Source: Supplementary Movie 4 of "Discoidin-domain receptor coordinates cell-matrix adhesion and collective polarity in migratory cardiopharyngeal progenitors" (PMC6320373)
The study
The authors examine how candidate receptor tyrosine kinases and surrounding tissues affect the movement of cardiopharyngeal progenitors, the trunk ventral cells (TVCs), in embryos of the tunicate Ciona robusta. TVCs form pairs, with a leader and a trailer cell.

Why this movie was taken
It is one of a series of tracking movies, one control and four with different receptors perturbed. Here the condition is Fgfr dn, a dominant-negative FGF receptor (the methods describe truncation to remove the cytoplasmic kinase domain). The enhancer driving it is not stated for this movie. Red: epidermal cell membranes (EfnB>hCD4::mCherry). Green: nuclei of the B7.5 lineage (Mesp>H2B::GFP), which includes TVCs and anterior tail muscle cells (ATMs). Single panel, live confocal imaging. Coloured lines are computed tracks of TVC nuclei, coloured by time (scale at lower right). Temporal step 3.4 min, 42 frames; the printed clock advances one second per frame, so it seems to count frames rather than real time. Scale bar 20 µm.

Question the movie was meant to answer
How do the TVCs move, and how are the two cells of a pair placed relative to each other, when Fgfr function is perturbed?

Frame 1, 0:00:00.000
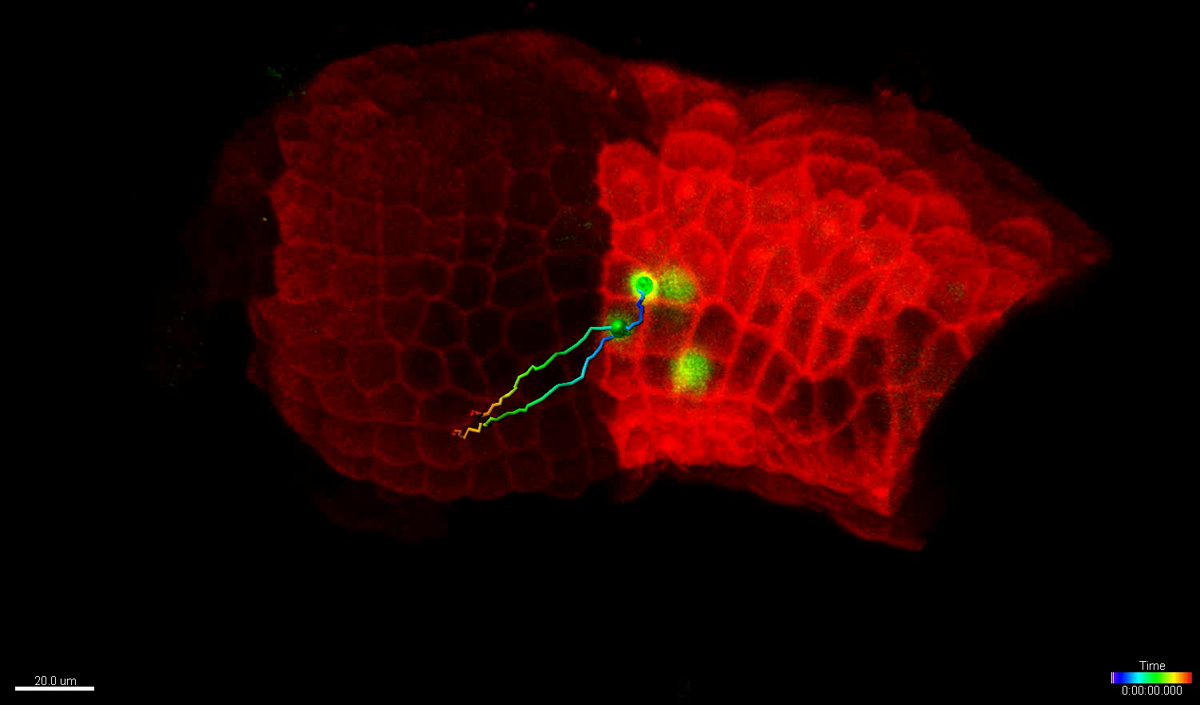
The B7.5 lineage has already separated into two kinds of cells on this side of a tailbud-stage Ciona embryo. H2B::GFP marks two nuclei at the trunk-tail boundary, where the tracks begin, so these are the TVCs. The two broader, untracked nuclei just behind them are probably anterior tail muscle cells, which stay in the tail.

In normal embryos, FGF/MAPK signalling helps set TVC fate when the founder cells divide. The TVCs then crawl as a polarised leader-trailer pair into the ventral trunk, between epidermis and endoderm, and later give rise to heart and pharyngeal muscle. In other work, dominant-negative FGFR made in the whole B7.5 lineage blocks TVC induction, whereas making it later, from a TVC-specific Foxf enhancer, spares both induction and migration [PMC5809146]. The driver is not stated here, but TVCs have clearly formed, so a late, TVC-restricted or mosaic perturbation is more likely than an early lineage-wide one. The test is whether they still migrate directionally and keep their order.

The pair has not yet entered the trunk. The nuclei lie about 13 µm apart, obliquely, with the presumed leader slightly further forward and more ventral. The tracks show the whole future path, so they are not evidence of movement yet. Epidermal CD4::mCherry drops sharply at this boundary, probably through mosaic inheritance of the transgene, since its bright patches lie elsewhere in other embryos of the series, rather than because trunk epidermis is missing.

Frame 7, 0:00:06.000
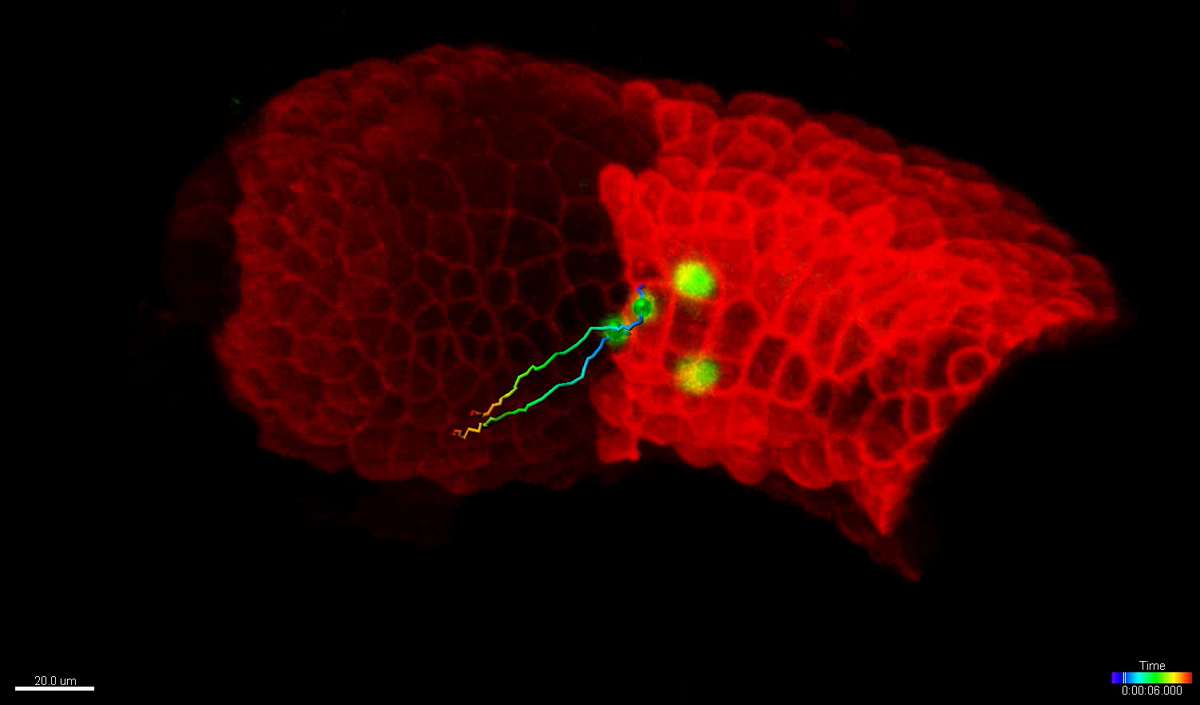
The trailer TVC is closing up behind its leader before the pair advances. Over six steps (about 20 min), its nucleus moves roughly 6 µm ventrally while the leader's shifts only about 1 µm, so the distance between nuclei falls from about 13 to 9 µm. Leader-trailer order is unchanged, and neither cell has clearly entered the trunk.

The trailer is also separating from the nearest presumed ATM: their nuclei go from about 9 to 14 µm apart, partly because the ATM nucleus shifts tailward. This fits TVCs leaving their muscle sisters, although tissue elongation probably contributes. The perturbation has therefore not blocked this early step, but its timing cannot be judged from one embryo.

Meanwhile the epidermis is remodelling. CD4::mCherry outlines rounded cells in the ventral tail, probably in mitosis, and trunk cells become smaller and more numerous, consistent with a round of division. The TVCs are thus starting out beneath a changing surface.

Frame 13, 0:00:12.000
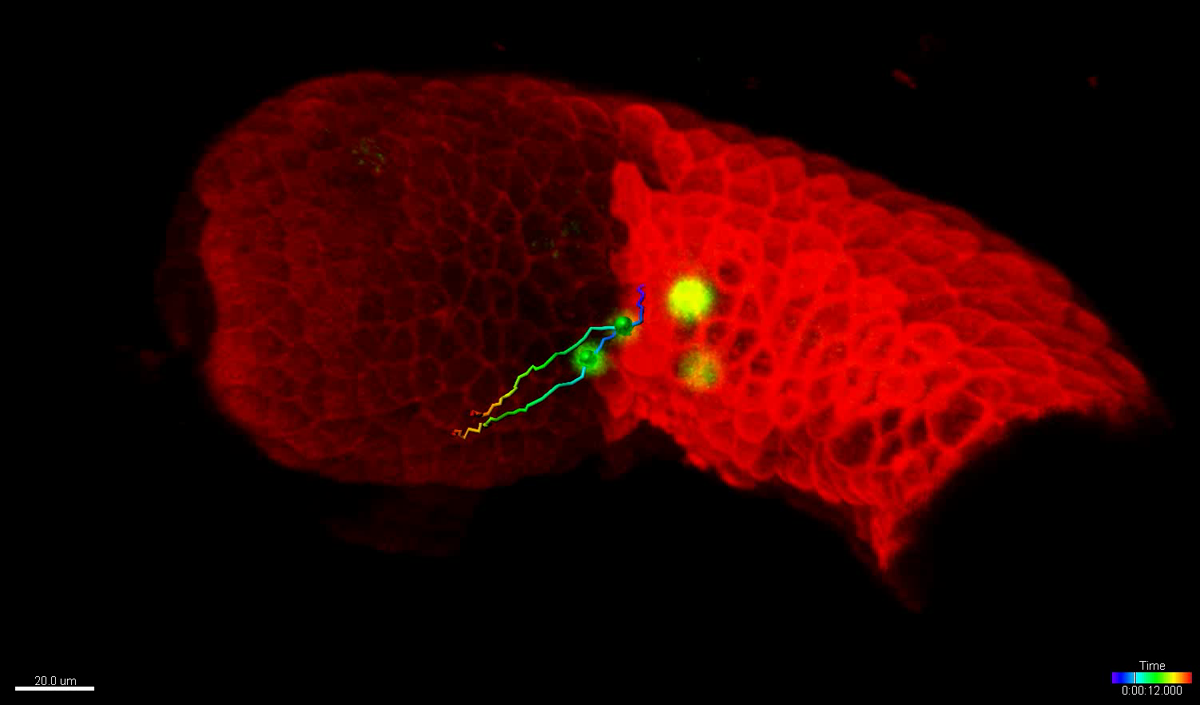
The TVC pair is now leaving the tail boundary, with the leader setting the pace. Over about 20 min the leader's nucleus advances roughly 10 µm forward and ventrally, passing beneath the weakly labelled trunk epidermis. The trailer's moves about 7 µm along a similar heading and is still at the boundary. The nuclei are about 12 µm apart again, so the earlier closing-up was temporary. Order is kept, so this perturbation has not prevented directed movement onset or leader-trailer arrangement here. Protrusions and contact cannot be judged from nuclei alone.

The presumed ATM nuclei stay behind in the tail and draw closer together, from about 24 to 18 µm. The trunk also lengthens and becomes shallower, and the dorsal ATM nucleus shifts ventrally, so tissue reshaping probably accounts for some of the TVCs' ventral displacement. Their forward separation from the ATMs suggests active migration.

In the ventral tail, large rounded epidermal cells give way to smaller, more numerous ones, strengthening the case for division.

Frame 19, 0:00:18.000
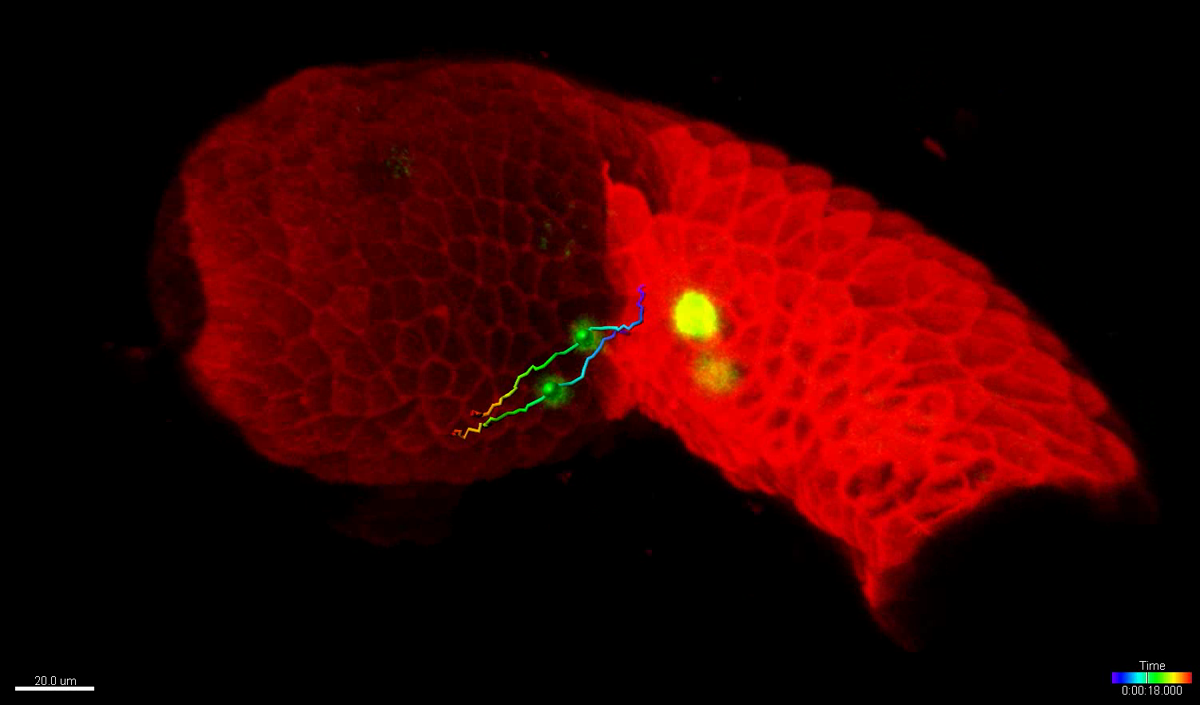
Both TVCs have now moved into the trunk, but the trailer is not following directly in the leader's path. Over about 20 min the leader's nucleus travels roughly 12 µm forward and ventrally, with much of its ventral movement early. The trailer's nucleus starts slowly, then covers about 10 µm on a flatter, mostly forward course past the boundary, turning ventrally only at the end.

The early lag stretches the pair: the nuclei reach a maximum of about 17.5 µm apart around clocks 15–17, then ease to about 16 µm as the trailer speeds up and the leader slows. The line joining them tilts to about 24° off the overall direction of travel, so the trailer lies behind and dorsal to the leader, far from side-by-side. In the series' control embryo the nuclei never separate by more than about 13 µm, and the pair stays within about 15° of its path once moving. The wider, more oblique spacing here could reflect weaker coordination between the cells under Fgfr dn, or ordinary variation between embryos; nuclei alone cannot show whether contact is lost.

The presumed ATMs remain in the tail, and the trailer's distance from the dorsal one grows from about 18 to 29 µm, strengthening the case for active migration. Ventral tail epidermal cells become narrower and more elongated as the tail bends ventrally, consistent with continuing tail morphogenesis.

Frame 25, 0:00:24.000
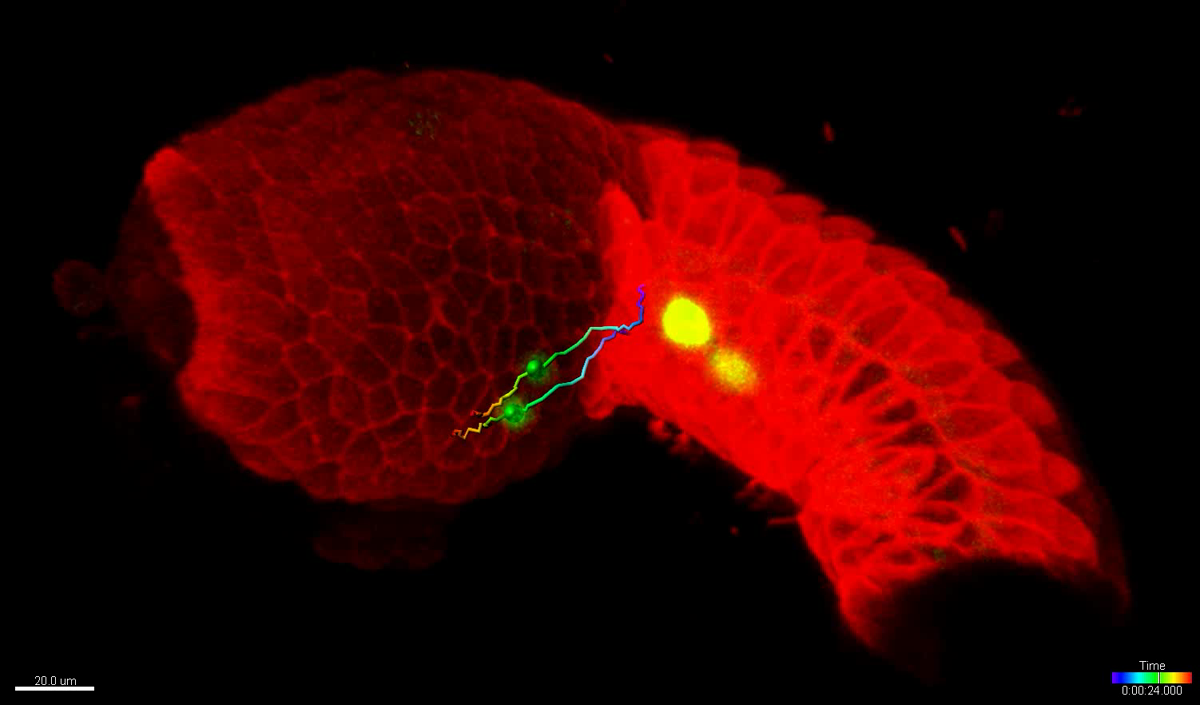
The trailer TVC is catching up, which favours a transient stretch over lasting separation of the pair. Over about 20 min its nucleus travels roughly 15 µm into the trunk, turning from its flatter course onto a ventral-forward path nearly parallel to the leader's. The leader's nucleus covers about 12 µm, so the gap falls from about 16 to 13 µm. Measured along their shared heading, the leader is still about 11 µm ahead, while the trailer follows on a parallel path about 6 µm more dorsal. Directed migration and order persist under this perturbation. In the control embryo of the series the trailer keeps closer to its leader's line, so the parallel path may be a subtle effect, but one embryo of each kind cannot establish that.

The presumed ATMs remain in the tail, and the trailer is now about 40 µm from the dorsal one. Trunk epidermis just dorsal to the pair shifts only about 2 µm, and tailward, so the TVCs are advancing relative to it rather than being carried.

Tail epidermal cells sharpen into ordered rows, with narrow, transversely elongated cells along the flank, while the tail slims and curves ventrally. This probably reflects cell rearrangement and shape change during tail elongation.

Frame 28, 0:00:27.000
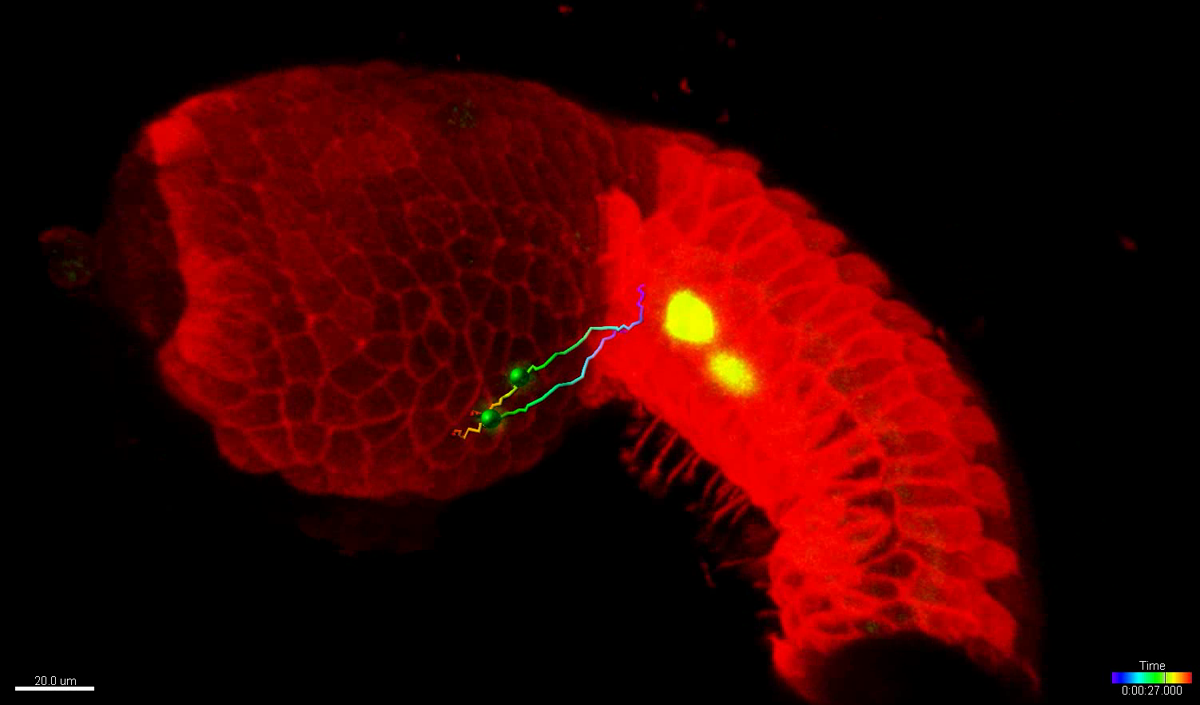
The TVC pair keeps migrating as an ordered pair, now in an uneven rhythm: the leader steps first and the trailer follows. Over about 10 min the leader's nucleus moves roughly 6 µm, mostly forward, with its largest step mid-interval. The trailer's nucleus barely moves at first, then covers about 5 µm. The gap widens briefly to about 14 µm and returns to 13 µm, so the earlier catch-up has stalled rather than restoring close spacing. This could reflect mechanical or signalling coupling between the cells, but both may simply be following the same substrate. Directed movement thus continues well into the trunk under this perturbation.

The presumed ATMs stay at the tail base, now about 46 µm from the trailer.

The tail curves further ventrally, probably through continuing tail morphogenesis. Fine CD4::mCherry-labelled processes grow out along its ventral surface, reaching up to about 15 µm. They may be membrane tethers drawn out by movement relative to an external attachment, or epidermal extensions into the tunic; these frames cannot distinguish them. The control embryo bears similar processes, so they are not a consequence of Fgfr dn.

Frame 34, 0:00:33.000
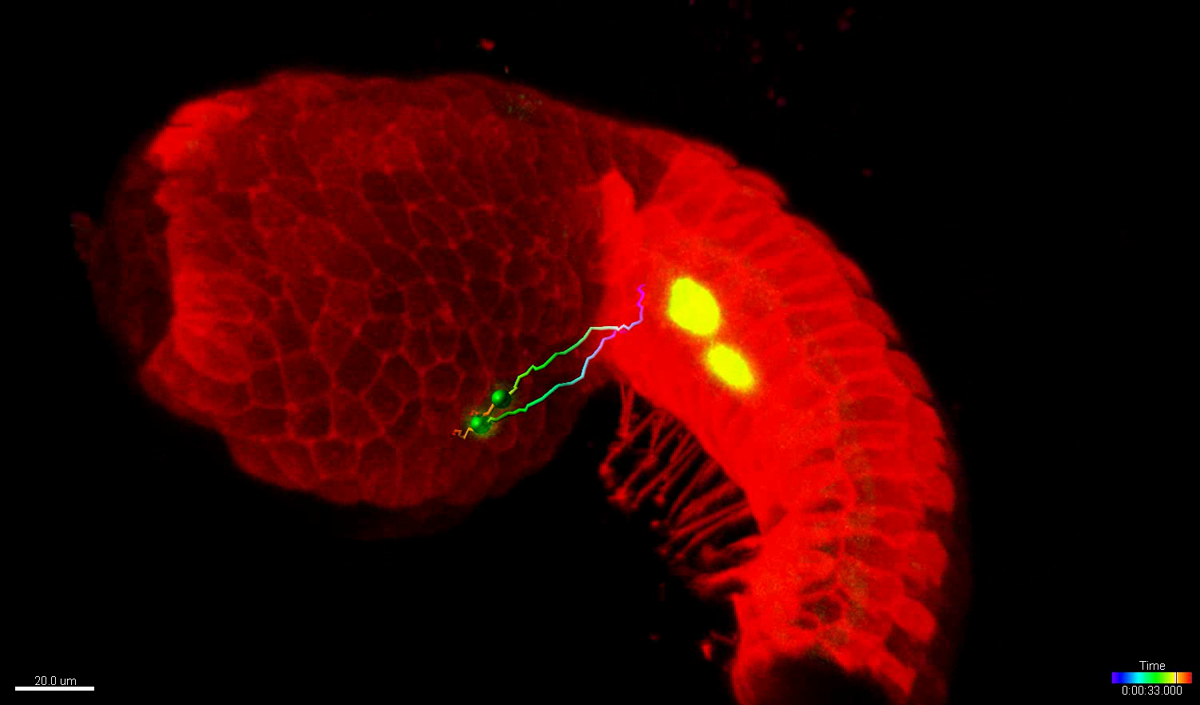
The TVC pair is slowing and closing up as the trailer makes up the ground it had lost. Over about 20 min the trailer's nucleus travels roughly 7 µm along its ventral-forward heading, with its largest step early, while the leader's advances only about 3 µm, compared with 11–13 µm in earlier intervals of similar length. The gap therefore falls from about 13 to 9 µm, so the stalled catch-up has resumed. The leader still leads and the pair is not side-by-side. Slowing could mean the leader is nearing its destination, or meeting resistance from surrounding tissue; a direct effect of the perturbation cannot be judged without the control.

The presumed ATM nuclei keep their 18 µm spacing at the tail base, now about 55 µm behind the trailer.

The tail slims and curls further ventrally. Its CD4::mCherry-labelled processes lengthen markedly, some with knobbed ends. Their tips reach outward while the nearby ventral surface barely moves, which weakens my earlier idea of tethers drawn out by tail movement and favours epidermal extension, though pulling on the tips remains possible.

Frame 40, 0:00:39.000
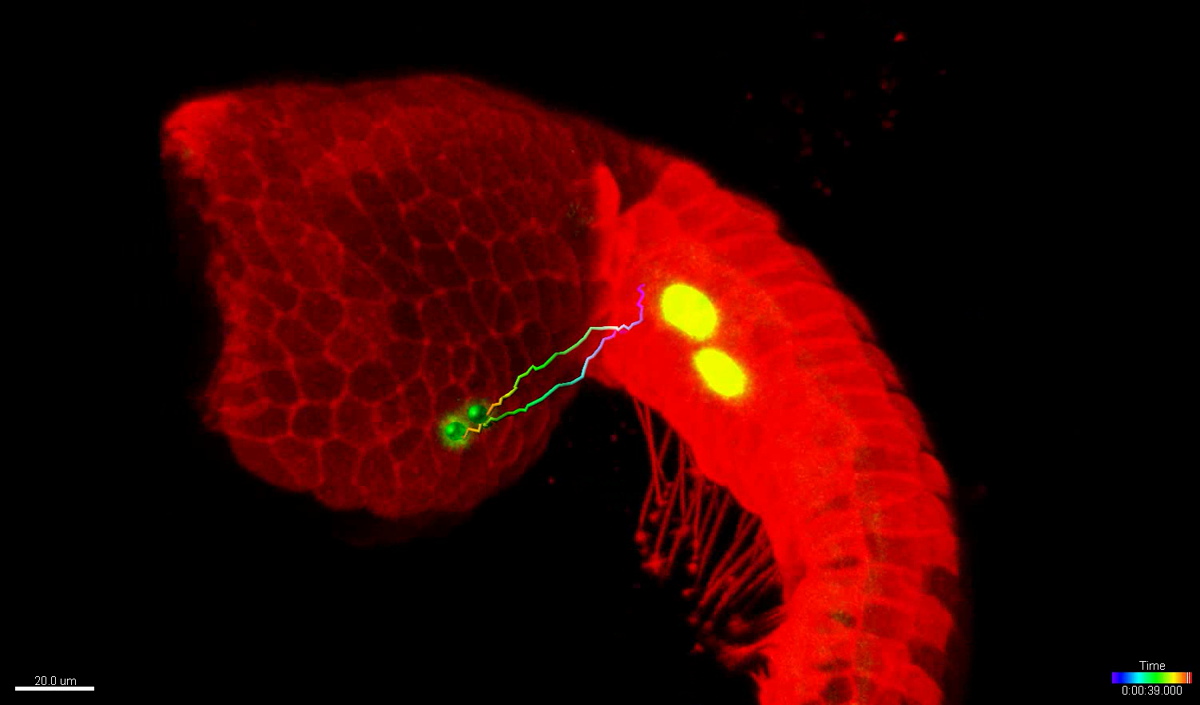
The TVC pair moves forward again and tightens, so the leader's slowing looks more like a pause than arrival at its destination. Over about 20 min the nuclei each travel roughly 7 µm, mostly early to mid-interval before nearly stalling. Trunk epidermal cells just dorsal to the pair slide about 4 µm tailward and 5 µm ventrally meanwhile, so the forward advance is not tissue carriage, although the smaller ventral part could be. The trailer is now about 60 µm from the dorsal ATM.

The leader heads mainly forward while the trailer also moves ventrally, converging on the leader's path. Their gap falls from about 8.5 to 7 µm, and the trailer lies more directly behind the leader. Under this perturbation the pair can thus regain a compact, ordered arrangement, although contact remains unseen.

The anterior trunk surface disappears progressively, probably because the embryo tilts out of the imaged volume, so late TVC displacement deserves caution. The knobbed tips of the ventral tail processes swing tailward by roughly 18 µm, but the tail wall slides about 15 µm the same way. The tips are therefore largely travelling with the tail, and this swing says little about whether they grow or are pulled.

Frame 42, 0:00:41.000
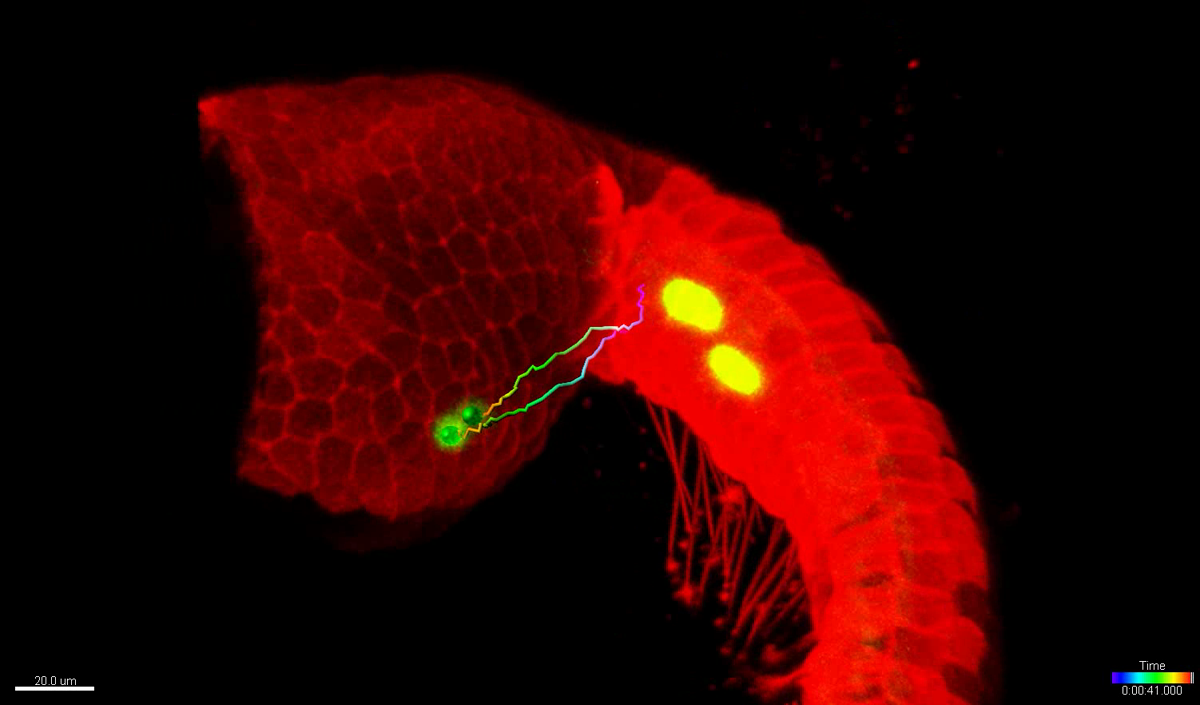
The TVC pair ends the movie holding its position and order, deep in the ventral trunk. Over about 7 min the two nuclei move only 1–2 µm, close to frame-to-frame jitter, with the leader ahead and the gap still 7–8 µm, slightly tighter than the 8–10 µm at the end of the control recording. This continues the stall that began late in the previous interval, but it is too brief to tell a pause from arrival. In this embryo, Fgfr dn has therefore not abolished directed migration or leader-trailer polarity; subtler defects in spacing or speed need more embryos.

The tail swings dorsally by about 7–8 µm along its more distal visible part, partly reversing its ventral curl, while the presumed ATM nuclei near its base shift about 2–4 µm. Tail straightening or embryo rotation could explain this, especially as more of the anterior trunk leaves the imaged volume. TVC–ATM distance is thus a poor measure of migration here. The knobbed tips of the epidermal processes move with the tail, arguing against anchorage to a fixed external surface.

